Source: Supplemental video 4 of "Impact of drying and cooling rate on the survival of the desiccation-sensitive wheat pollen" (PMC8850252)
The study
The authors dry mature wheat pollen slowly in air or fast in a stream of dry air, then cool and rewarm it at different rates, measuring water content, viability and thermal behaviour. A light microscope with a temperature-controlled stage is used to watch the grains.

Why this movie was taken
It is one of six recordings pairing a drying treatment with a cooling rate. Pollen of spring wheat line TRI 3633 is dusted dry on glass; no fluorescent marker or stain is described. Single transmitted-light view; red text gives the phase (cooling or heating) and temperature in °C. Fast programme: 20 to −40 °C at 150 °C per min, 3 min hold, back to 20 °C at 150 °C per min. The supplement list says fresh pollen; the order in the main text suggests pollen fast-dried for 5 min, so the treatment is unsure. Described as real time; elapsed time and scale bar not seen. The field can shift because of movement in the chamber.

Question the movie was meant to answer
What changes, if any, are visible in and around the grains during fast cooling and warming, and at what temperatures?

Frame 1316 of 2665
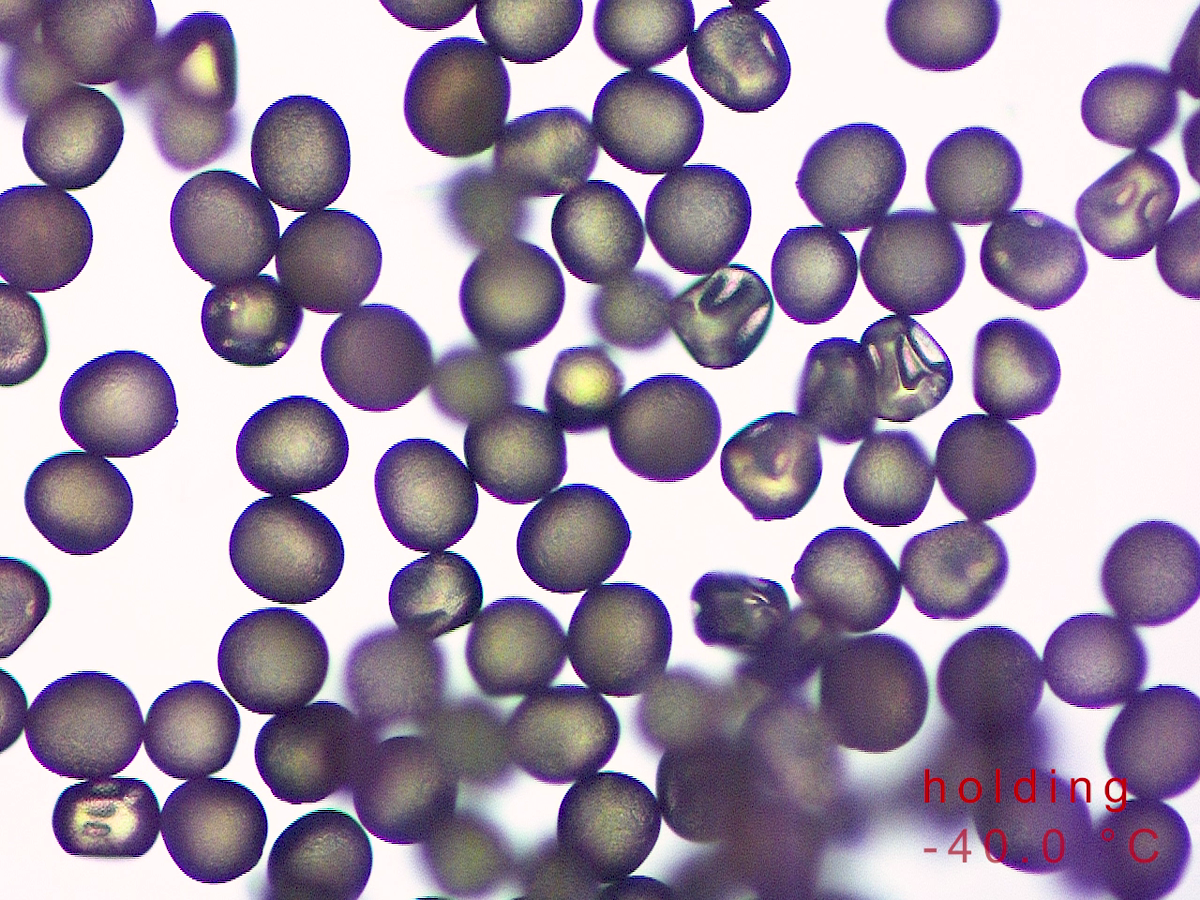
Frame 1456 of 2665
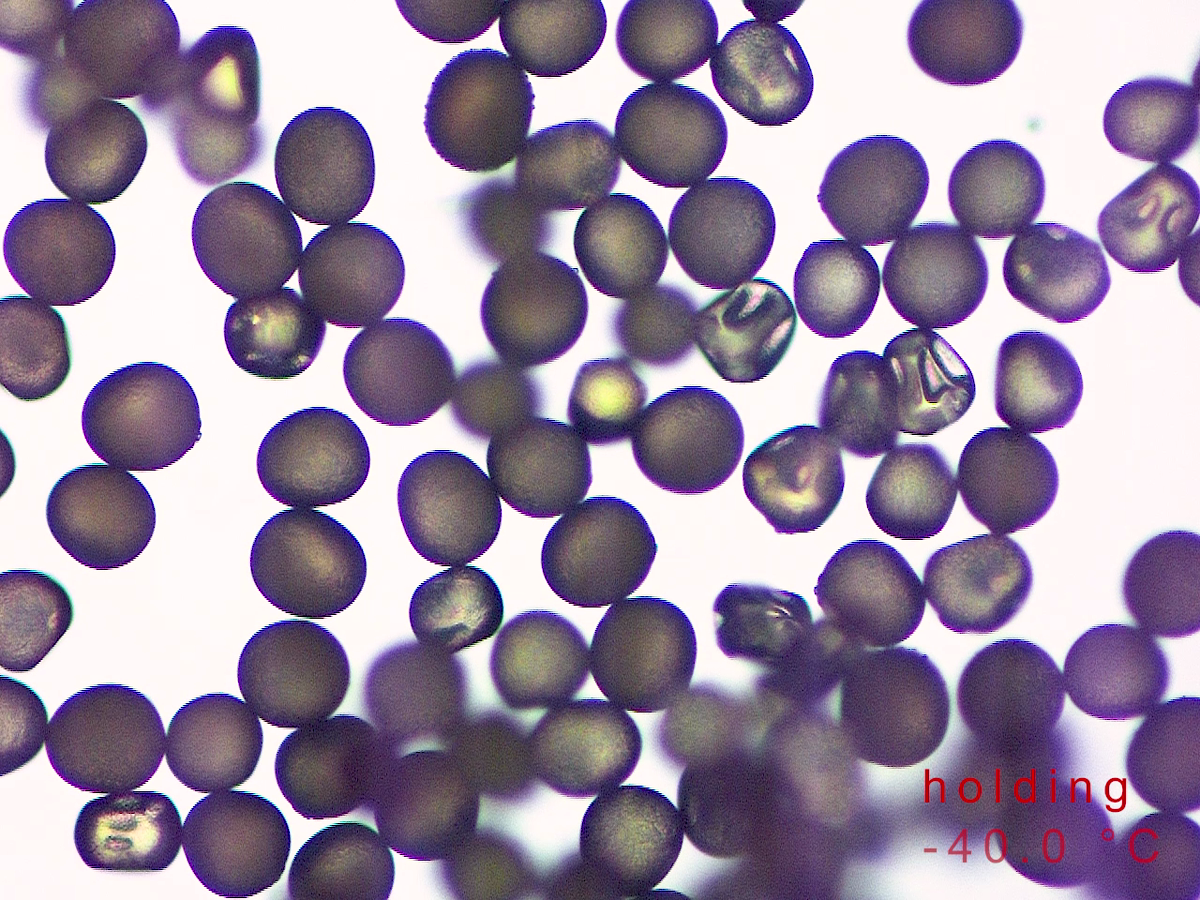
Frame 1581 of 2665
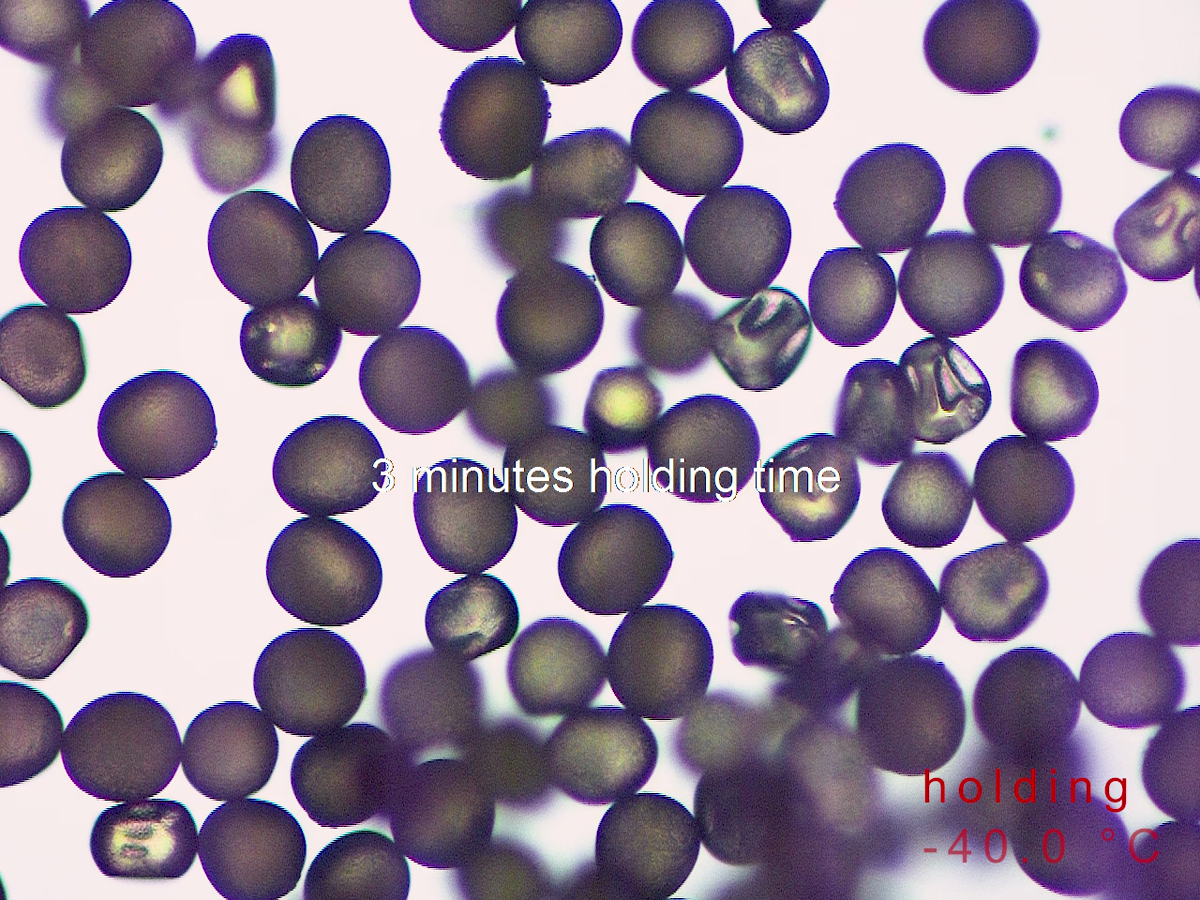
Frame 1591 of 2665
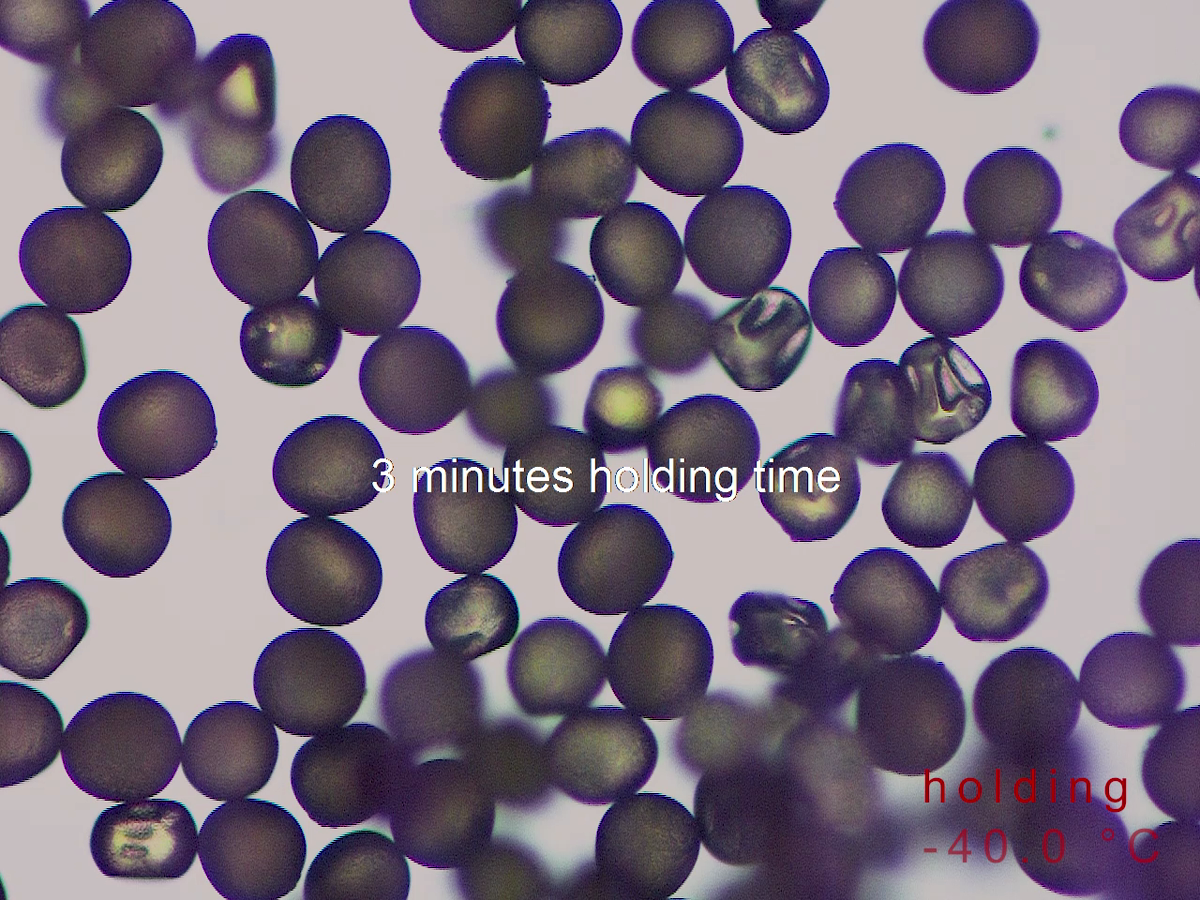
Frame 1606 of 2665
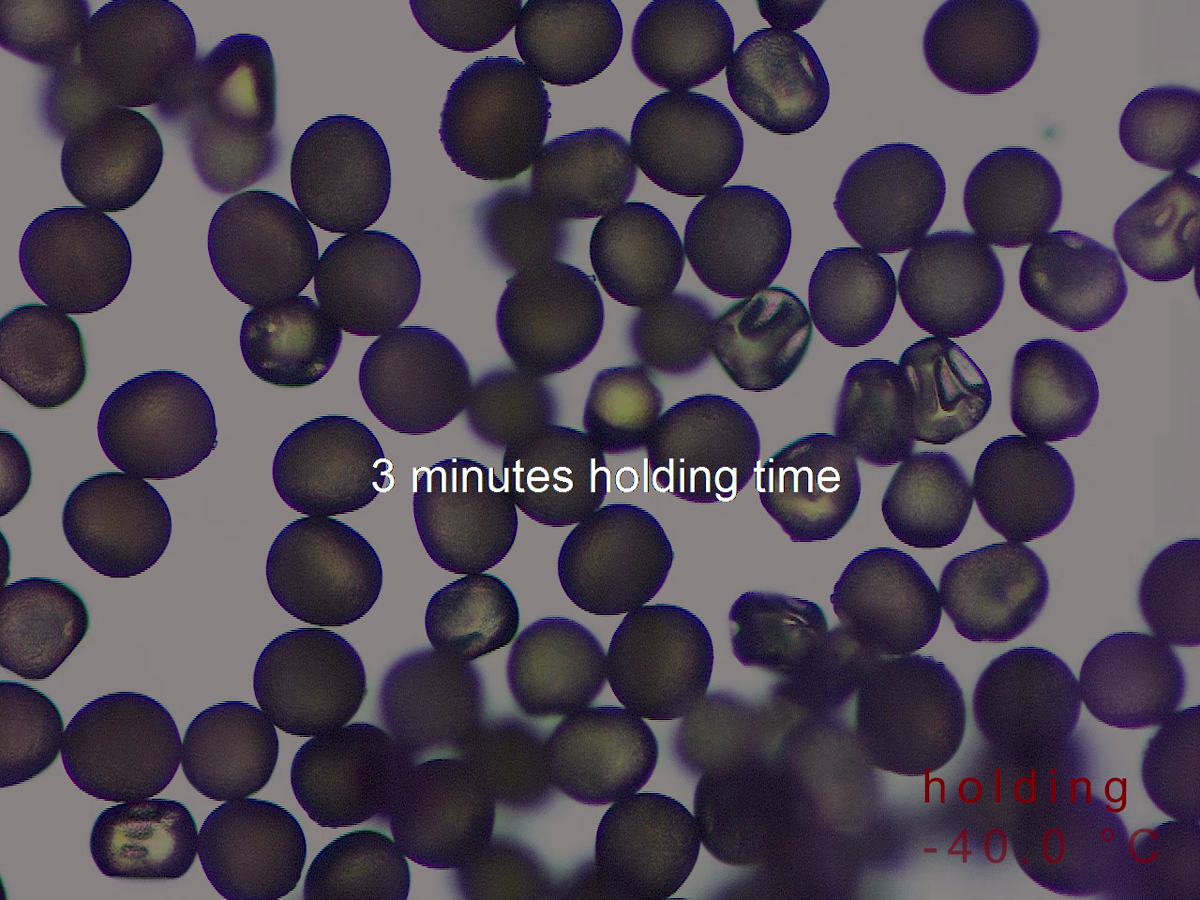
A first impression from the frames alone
Each grain's freezing rank predicts its blackening and clearing rank. Seen: the upper column grain is still pale at frame 1385, is already dark at frame 2094 while early-frozen grains of the trio are lighter, and is already lighter at frame 2306 while they stay dark. The notes report the same order across the field. Inference: one grain property, probably water content or solute concentration, sets all three events. Against this, drier sap would be expected to have a higher glass transition and so mobilise later, yet the late freezers blacken first. An alternative is that early freezers crystallised more completely and left less trapped water to respond. Local temperature differences could also contribute.

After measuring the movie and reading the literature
Late-freezing pollen grains blacken and thaw first
In one recording of quickly chilled wheat pollen, all 19 grains that were slow to freeze turned black and cleared at cooler temperatures on rewarming than the typical early-freezing grain, which would fit grains differing in dryness, though no grain's water was measured.

Wheat pollen chilled at 150 C per minute does not freeze all at once. During the -40 C hold each plump grain darkens at its own moment; on rewarming it blackens, then clears. Does its place in the first event predict the other two?

Mostly yes, in this movie. In 42 of 47 tracked grains all three events could be timed. Of 765 pairs, the later freezer blackened cooler in 636 and cleared cooler in 605. All 19 late freezers fall below the early median for both. Overall rho is -0.81 and -0.73, unchanged when position is removed; neighbours agree in 29 and 30 of 33 pairs. But within the 19 late freezers rank predicts nothing, and within the 23 early ones clearing is only a trend. "Rank predicts rank" is therefore too fine: freezing separates early from late and grades the early-to-middle range. The picture also refreshes only every 32 frames, 2.6 C in warming.

No other movie repeats it in full. Fast-cooled fresh pollen shows no significant order in ten grains, a test with low power. Slow-cooled fresh pollen shows late freezers ahead in partial blackening (0.75, n=11), not in half-blackening or clearing.

The sign is informative. A badly coupled grain would freeze late and warm late, the opposite of what is seen. A warm spot would give equal shifts and spatial clusters; the slope is 0.55 and no significant clustering appears. Smaller grains freeze later and clear cooler. In the paper's own bulk calorimetry, drying moves cooling exotherms, a small warming event near -27 to -30 C, and melting all to lower temperature. That answers the first reader's objection that drier sap should respond later, and makes water or solute content the likeliest common cause. It is still untested: no grain's water was measured. Two facts pull the other way. The paper's microscope means show no cooler blackening after drying, and freezing tracks blackening beyond what melting explains (-0.52), leaving a share for ice texture.

The source names the events and shows the bulk effect of drying; sucrose droplets show a similar optical sequence. What is left as new is modest: the same link seen between single grains of one sample. Repeat cycles with single-grain water measured beforehand would decide it.

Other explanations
1. Thermal lag from poor contact: delays freezing but also blackening and clearing; observed sign is opposite. 0.03.
2. Fixed local temperature offset: right sign, but predicts equal shifts and spatial clustering. Found slope 0.55, no significant clustering, touching grains 27 and 11 differing by 3.4 C in blackening. Per-grain stacking offsets not excluded. 0.08.
3. Grain volume alone (more nucleation sites): explains freezing, not melting; links survive size control, though size was an ellipse fit to free edges. 0.07.
4. Ice amount or texture set at freezing (early freezers crystallised more completely). For: freezing tracks blackening beyond clearing (-0.52), and freezing adds nothing to clearing once blackening is known (0.18). Against: darkening-step size does not explain the link (-0.74 after removal); melting order would need a separate cause. 0.15.
5. Analysis artefact: single-refresh fractions agree (0.83 to 0.78 blackening; 0.47 to 0.73 clearing); global exposure cannot reorder grains. 0.02.

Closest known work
Nearest opened: PMC8850252 (source): bulk drying moves freezing, a warming event and melting cooler. Left as new: the link between these events across single grains within one sample.
PMC10976881 (opened, passages): sucrose droplets change brightness on freezing, near -33 C as the freeze-concentrated state is approached, and at melting; melting depends on concentration. Differs: no cells, and no ranking of individual droplets in the passages read.
Abstract openings only: PMC5756836 (branches with less water freeze cooler; tissue level), PMC5042431 (mouse embryos, flashing as intracellular ice), PMC5941198 (solutes and ice nucleation). Mazur 2005 known only through the source's citation.

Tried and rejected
Watershed seeding missed touching grains; replaced by hand seeds checked on overlays. First movie 3 tracking was lost across the cut and its blackening window started too late; redone, result still negative. Movie 3 temperatures not used, as blackening began before the heating label. Elongation: no link. Darkening-step size and post/frozen contrast: no explanation of the link. Fine ranking among late freezers: rejected. Not possible here: repeat cycles, single-grain water. Six searches of open papers found no per-grain ranking.

